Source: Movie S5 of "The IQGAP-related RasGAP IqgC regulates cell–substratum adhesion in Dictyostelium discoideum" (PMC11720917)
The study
The authors use mutants, fluorescently tagged proteins, detachment and migration assays and biochemistry to ask what IqgC, a RasGAP, does in attachment of Dictyostelium amoebae to a surface.

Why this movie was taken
It is part of a set in which YFP-IqgC is expressed in cells lacking one adhesion-related protein, here (probably) the adaptor paxillin B. A vegetative, randomly migrating cell on glass is filmed by TIRF microscopy (penetration depth 100 nm), so signal comes from close to the ventral surface. Yellow is YFP-IqgC. Single panel, one frame per second; the printed clock (min:s) runs from 00:00 to 03:22. Scale bar 10 µm.

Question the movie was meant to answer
How is YFP-IqgC distributed at the ventral surface of a migrating cell lacking this protein, and does the distribution change over time?

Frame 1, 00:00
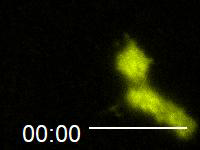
A Dictyostelium amoeba crawls by extending actin-driven pseudopods, gripping the glass through its ventral membrane and releasing its rear. It has no classical integrin heterodimers. In other work, integrin-β-like Sib proteins, talin, myosin VII and paxillin B have been linked to attachment, and paxillin marks small, short-lived ventral foci. IqgC, an IQGAP-related RasGAP, speeds GTP hydrolysis on Ras and so can damp Ras signalling to the cortex. In wild-type cells it enters ventral foci about 4 s after paxillin B, and it was not detected in foci of paxillin B knockouts (PMC12871552). The experiment asks whether IqgC still gathers at discrete ventral sites in this cell, which by the movie set's caption lacks paxillin B.

At the start, the cell appears to touch the glass through two zones, a compact one about 3–4 µm across and an elongated one, joined by a dimmer waist. Because TIRF excites only about the lowest 100 nm, the waist is probably arched slightly off the glass, although two touching cells are not excluded. Short pointed projections leave the compact zone, probably filopodia or retraction fibres.

YFP-IqgC fills both zones almost evenly, with mild mottling but no distinct foci, so much of it may be cytosolic protein near the membrane. A faint patch beside the cell may be a barely touching protrusion or membrane left behind. One frame cannot show which end leads or whether foci form later.

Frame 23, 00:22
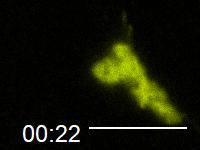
The amoeba changes direction by abandoning one protrusion and extending another. The compact zone first advances almost 2 µm away from the elongated zone, until about 00:10. Its edge then withdraws, leaving thin strands that stay on the glass. The middle strand does more than stay: between 00:12 and 00:20 its tip moves on by roughly another 0.7 µm, beyond anywhere the lobe had reached, so it is probably a growing filopodium, whereas its neighbours fade in place like retraction fibres. A side protrusion appears below this lobe and is partly reabsorbed. Between 00:20 and 00:22 a broad pseudopod appears on the same side, its edge gaining about 1.6 µm in 2 s. Arp2/3-dependent actin assembly probably drives it, although starved wild-type cells average about 0.55 µm/s (PMC7725310), so part of this speed may be an overhanging pseudopod settling onto the glass. The opposite end shortens by about 2 µm, which marks it as the rear.

The waist becomes a continuous contact that widens as the zones draw together, which favours one cell over two. The cell can therefore still grip and release without the missing protein.

YFP-IqgC fills new and withdrawing regions about equally, and its mottling does not persist as foci. A dimmer spot in the new pseudopod may be membrane lifted off the glass.

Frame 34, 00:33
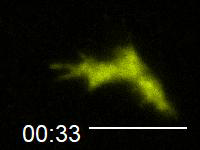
The amoeba commits to its new side pseudopod, which reaches forward and then settles onto the glass. The tip advances about 4–4.5 µm in 11 s, fastest at the start, a size and duration close to those of pseudopods measured in starved wild-type cells, about 5.4 µm in 11.6 s (PMC7725310). By 00:24 only a rounded distal patch touches closely, joined to the body by a dim bridge, so the pseudopod probably arches over the glass. The bridge regains close contact by 00:28, and the dim spot at 00:22 may have been the start of that arch.

The front then splits into two thin projections that lengthen over fresh glass, so these are probably filopodia rather than retraction fibres. A pointed corner with a concave margin suggests cortical tension pulling between anchored sites. Meanwhile the old strands fade and the rear narrows and shortens by slightly more than 1 µm, so extension outpaces release.

YFP-IqgC is no stronger in the distal patch than in the body, so the patch reflects membrane touchdown rather than an IqgC focus. Brief bright mottles again fail to persist.

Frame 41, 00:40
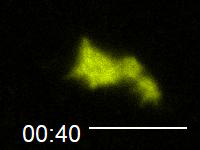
The amoeba moves its main grip from the old body to the new front, spreading the pseudopod sideways while the rear lets go. Little changes until about 00:35. The front lobe then broadens, and its upper side pushes out by about 2 µm into a pointed corner by 00:40, probably by renewed actin assembly and membrane settling onto the glass. The upper thin projection fades with its tip almost in place, so it probably lifts off or empties, while the lower one shortens into the lobe.

The older body contact draws in and rounds up, and the rear shortens by about 1.5 µm, probably through myosin II contraction and peeling. Dim necks now separate three contact zones, suggesting partial lift-off between them. The front's lower corner barely moves, consistent with an anchored site, yet it gathers no extra YFP-IqgC.

YFP-IqgC becomes stronger across the front lobe than behind. A bright area near its neck at 00:38–00:39 soon blends in, so closer contact or cytoplasmic inflow explains this better than a stable focus, although broad recruitment remains possible.

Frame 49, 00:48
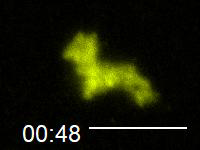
The amoeba turns again, sending a narrow pseudopod from the pointed corner of its front lobe and then spreading the tip sideways. The tip advances about 1 µm by 00:45, probably through continued actin assembly. A side corner then extends by about 1 µm, mostly by 00:47, leaving a broad distal lobe on a narrower neck. The thin projection left from the earlier front disappears by about 00:44, so the cell withdraws or lifts one front as it builds another.

The dim neck behind the front fills in, suggesting that the ventral membrane settles back onto the glass. The rear shortens only slightly, so extension again runs ahead of release. The front's lower corner holds until 00:47, then pushes out by almost 1 µm, so any anchor there did not block protrusion.

YFP-IqgC is not enriched in the new lobe. Two small brighter spots near the lower margin recur in nearly the same places, one from about 00:41 and the other from about 00:44, to 00:48. They are only about 5–20% above the contact around them, much fainter than typical IqgC foci in a wild-type cell filmed the same way, so they are weak candidates for foci and uneven membrane contact explains them as well.

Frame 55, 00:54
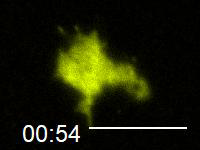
The amoeba runs two protrusions at once, then fills the gap between them and lets one weaken. The front's lower corner lengthens by about 2.5 µm into a narrow projection, slowing almost to a stop by 00:54, probably because actin assembly at its tip fades. From 00:51 to 00:54 the concave margin between it and the upper lobe spreads outward, joining both into one broad contact, while the projection thins and dims, consistent with emptying or peeling.

The upper margin grows fine projections from about 00:51. By 00:54 two are isolated tips beyond a dimmer, receding edge. At least one moved outward first, which favours filopodia whose bases lifted over retraction fibres alone. The rear shortens by less than 1 µm and dims, suggesting partial release.

YFP-IqgC briefly brightens in the projection tip at 00:49–00:50, but this signal travels with the tip, unlike a fixed adhesion. The two candidate foci blend away by about 00:51. The brighter lower lobe at 00:54 is broad, so closer contact or thicker cytoplasm near the glass remains likely.

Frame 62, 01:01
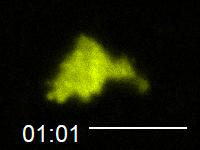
The amoeba drops its failed lower projection and builds a new pseudopod beside it. About 2 µm of the projection leaves the evanescent field in one second, by 00:55. That is probably too fast for gradual actin disassembly, so it most likely peeled off the glass or snapped back, leaving a blunt stub. From about 00:56 the neighbouring corner of the front lobe advances steadily by roughly 1.5–2 µm, probably through renewed actin assembly.

The opposite, upper margin loses its isolated tips and narrows toward a point. A faint strand there holds its tip nearly still from 00:56 to 01:00, so it may be a retraction fibre or a stalled filopodium. The rear thins and dims while its end moves little, suggesting that its sides peel before its last attachment.

YFP-IqgC is not enriched in the new corner. A dim area within the lobe fills in by 00:58, probably as membrane settles. A brighter band near the neck lasts several seconds, but it is broad and blurred, favouring closer contact or thicker cytoplasm over a discrete focus.

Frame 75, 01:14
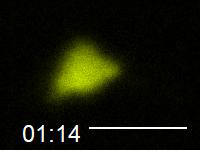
The amoeba releases its old rear and gathers itself into one compact contact, while its newest front stalls. The rear tip dims almost in place until about 01:05, then leaves the evanescent field. This supports the earlier idea that the sides peel first and the last attachment then lets go. The remaining rear is drawn in, making about 3 µm of shortening in all, probably through myosin II contraction, and a very faint strand left along its former path may be a retraction fibre or rear membrane held just above the glass.

The front corner splits into two fine projections, one lengthening by under 1 µm until about 01:05. Both then fade, probably lifting or emptying as actin assembly wanes.

From about 01:05 to 01:12, YFP-IqgC brightens over a 2–3 µm central-lower area as the contact compacts, to roughly 30% above the upper part of the lobe. This patch is too diffuse to call a focus; closer contact or inflowing cytoplasm would explain it. By 01:14 the whole cell is blurred, so a focus shift, rather than detachment alone, may have erased fine structure and IqgC cannot be judged there.

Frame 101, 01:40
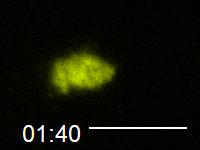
The amoeba pauses in place, trimming its outlying contacts into a compact grip rather than committing to a new front. Sharp margins return at 01:15, one second after the blur, so that blur was mainly a brief focus shift. The rear is not quite gone: beyond the tapered end a dim strand reaching about 2 µm from the body thickens from 01:16 and gathers into a rounded patch by 01:20–01:21, as if rear membrane briefly settled back onto the glass. Its outer end draws inward and the patch fades by 01:27, probably by peeling and being taken into the body. The upper margin draws in by roughly 1 µm, consistent with cortical contraction, while the tapered end moves only about 0.5 µm.

A thin projection just over 1 µm long appears at the opposite upper corner by 01:27. It persists at 01:31, then leaves an isolated faint tip at 01:36, as if its shaft lifted before its end; it is probably an exploratory filopodium. A lower corner stays almost fixed and stands out as a short spur at 01:40 as the margin beside it recedes, suggesting local anchorage.

YFP-IqgC does not concentrate at that spur. A brighter central area recurs in roughly the same region, but it is diffuse and varies in shape, so closer contact remains as likely as recruitment.

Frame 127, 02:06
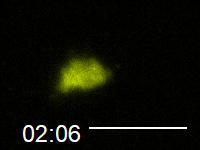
The amoeba tests a new direction with a narrow protrusion from its lower spur, then abandons it and shrinks its grip further. By 01:44 an isolated patch has touched down about 1.5 µm beyond the spur, so its connecting shaft probably arches above the evanescent field, as at 00:24. The gap fills between 01:49 and 01:53, leaving a continuous tapered projection whose tip shifts only slightly until 01:57, consistent with attachment or stalled actin assembly. It then dims almost in place and is nearly gone by 02:06, probably by peeling or emptying. The spur I read as a local anchor may therefore have been the base of this protrusion.

Meanwhile the side margin above the spur recedes by almost 1 µm and the whole contact shortens, probably through cortical contraction and peeling.

YFP-IqgC is no stronger in the touchdown patch than in the body. From 01:49 to 01:57 it brightens at the projection's base, but this signal lengthens and blends with the body, favouring cytoplasmic inflow or closer contact over a fixed focus.

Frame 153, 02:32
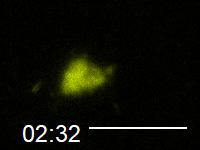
The amoeba stops shrinking its grip and re-spreads the side that had just abandoned a protrusion, while probing the glass beyond it. The contact is a compact oval at 02:10. By 02:15 the lower spur pushes back out by nearly 1 µm and the upper margin rises to a blunt point, probably through renewed actin assembly and membrane settling. Little then changes until 02:28–02:32, when the concave margin beside the spur fills in.

Faint isolated spots appear off this side from about 02:23, the first about 2 µm beyond the spur, and by 02:32 a patch about 1 µm long touches down some 2.5 µm to the side, probably the tip of a filopodium or arched pseudopod. Another faint spot, below the opposite end, appears at 02:14 and recurs in nearly the same place. The glass there carried no signal until about 02:08, so a newly touching, held filopodial tip fits better than membrane left behind. The tapered end also gains a thin projection.

YFP-IqgC becomes about 25% stronger in the re-spreading half than in the tapered half, mostly because the tapered half dims. The difference is broad, favouring differences in contact or cytoplasm thickness over discrete foci. The outlying patch is dimmer than the body, so it shows no clear IqgC enrichment.

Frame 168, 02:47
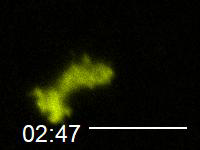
The amoeba ends its pause by committing to a new pseudopod, placing its tip on the glass before the shaft. At 02:33–02:34 a small spot touches down about 2 µm beyond the lower spur, at the place where a faint spot had flickered from 02:23, so a thin tip had probably scouted this site about 10 s earlier. By 02:37 a continuous contact about 3 µm long joins it to the body. Filling this gap so quickly suggests that an arched pseudopod settled onto the glass, more than that its edge crept forward. The tip then advances only about 1 µm by 02:47, while the lobe spreads sideways and sprouts pointed corners, probably through renewed actin assembly.

The earlier outlying patch fades by 02:40, yet a corner reaches nearly the same place at 02:44 and fills in by 02:47, so it may have been a filopodial tip scouting that site. The old body contact narrows, but its tapered end broadens without withdrawing, so extension again precedes rear release.

YFP-IqgC becomes about 20% stronger across the new lobe than in the body, especially from 02:42. The signal is broad and shifts in shape, so closer contact or cytoplasmic inflow could explain it, although diffuse recruitment remains possible; no discrete focus persists.

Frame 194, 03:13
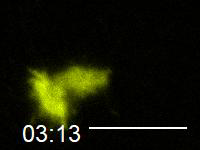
The amoeba stretches a narrow arm from its new front, loses it together with a second projection, then respreads on the same side. By 02:51 the side corner has lengthened by roughly 1 µm, and its end is clearly forked by 02:53, perhaps as two actin-rich tips compete. As this arm dims, a blunt projection about 1 µm long grows from the lobe's lower corner at 02:56–02:59. It leaves the evanescent field within about a second, by 03:00, too fast for gradual disassembly, so it probably peeled or snapped back. By then most of the forked arm has gone too, leaving one faint prong apart from the body, so its shaft probably lifted before its end. Losing both together suggests that the lobe contracts as it compacts. From 03:04 to 03:09 the upper corner pushes out again by about 1 µm, then tapers to a point near the site the prong had probed, probably through renewed actin assembly. The old body's far end retreats only about 0.5 µm, so release still lags.

YFP-IqgC stays about 20% stronger in the front lobe, and from 03:08–03:10 forms a band several micrometres long toward its outer side, still present at 03:13. This is broad and follows the re-spreading, so closer contact, cytoplasmic inflow or diffuse recruitment fit better than discrete foci. In other work IqgC accumulates only weakly in the actin-rich zones of leading pseudopodia (PMC12871552), which a modest band like this could match.

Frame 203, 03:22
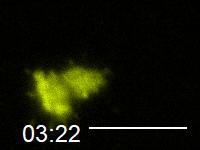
The amoeba stops advancing and trims the edges of its new front, while a dim cleft again separates that front from the old body. The front's lower tip draws in by about 1 µm, mostly by 03:18. Its upper corner thins to a strand that is nearly gone by 03:22, leaving a faint tip almost in place, so it was probably a retraction fibre or stalled filopodium that lifted or emptied. The lobe's inner side broadens slightly, consistent with membrane settling. The old body loses about 0.5 µm at its far end and keeps a small lower corner from 03:16, perhaps a local attachment.

YFP-IqgC stays strongest along the front's outer margin and lower end, about 20–30% above the lobe's inner side. The margin beside it has stalled and slips back by 0.2–0.4 µm, so the band does not simply mark protrusion; tighter contact there or cortical recruitment could explain it.

Across the movie this cell grips and releases without lasting discrete IqgC foci. In wild-type, rasG-null, talin A-null and myosin VII-null cells of the same set, bright IqgC spots are roughly ten or more times as dense and some hold their place for tens of seconds. Losing that pattern only here fits a specific need for paxillin B, as reported for knockout cells (PMC12871552), although each movie shows a single example.

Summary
A Dictyostelium amoeba moves by placing new membrane on the glass, shifting its grip there and releasing old contacts, through actin-driven protrusion and, probably, myosin II contraction. This cell first withdrew one lobe and sent out a side pseudopod (00:20–00:33), which touched down at its tip before its shaft settled. The grip moved into that front by 00:40, while the rear narrowed and mostly let go around 01:05–01:14; a remnant of it touched the glass again at 01:16–01:21 and was gone by 01:27. From 01:15 to about 02:28 the cell largely stayed in place, trimming its contact and testing a protrusion that failed by 02:06. It then planted a new pseudopod (02:33–02:47), which became the main front, lost two side projections around 03:00, respread, and trimmed that front's edges by 03:22. Extension usually ran ahead of rear release. Overall the contact shifted roughly 8 µm, so this cell can attach, detach and turn without paxillin B. YFP-IqgC followed the whole contact and brightened mainly over broad areas.

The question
YFP-IqgC is spread diffusely over the ventral contact of this paxillin B-null cell, and its distribution does change, but mainly as broad regional brightening. It is nearly even at 00:00, stronger in the front lobe at 00:40, about 25% stronger in the re-spreading half at 02:32, and banded along the front's outer margin from about 03:08 to 03:22. Two small spots at 00:41–00:48 were at most 20% above their surroundings and faded by about 00:51.

The set's other movies give the comparison. Counting compact spots more than 30% above their surroundings, this cell has about 1 per 100 µm² of contact at a time and none lasting beyond 13 s. Example wild-type, rasG-null, talin A-null and myosin VII-null cells have about 15–29, and in each some last 50 s or more. The absence of lasting foci therefore fits a specific need for paxillin B, and agrees with the authors' report that IqgC was not detected in foci of paxillin B knockouts (PMC12871552). The movie does not show whether the foci themselves, or only IqgC in them, are missing. Nor can it separate recruitment from closer contact or thicker cytoplasm in the broad bright areas, and one cell per strain is an example, not a count. The frame at 01:14 is out of focus.

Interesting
First, protrusions often touched down tip-first (00:24, 01:43, 02:34), with the gap filling within seconds, and the 02:34 tip landed where a faint spot had flickered about 10 s before. Pseudopods may arch over the glass and use thin tips to choose sites. I am fairly confident of the pattern, less of the arching and the choosing; TIRF with interference reflection or a membrane marker would test it.

Second, some thin projections dimmed along the shaft while a faint tip remained (00:54, 01:36, 03:00). Tips may adhere more strongly than shafts, and would do so here without paxillin B, but emptying or protrusion from above could look similar. Confidence is moderate; imaging a membrane marker with talin or myosin VII, in otherwise matched cells, would help.

Third, an IqgC band formed in the spreading front at 03:08–03:10 and stayed 20–30% above the lobe's inner side as that edge stalled and slipped back slightly. IqgC is known to accumulate weakly in the actin-rich zones of leading pseudopodia (PMC12871552), so the band might be that pool, left unaffected by the loss of paxillin B, and might damp Ras as the front stops. Confidence is low. Ratio imaging against a cytosolic marker, with an active-Ras reporter, could show whether it is enriched and which signal comes first.

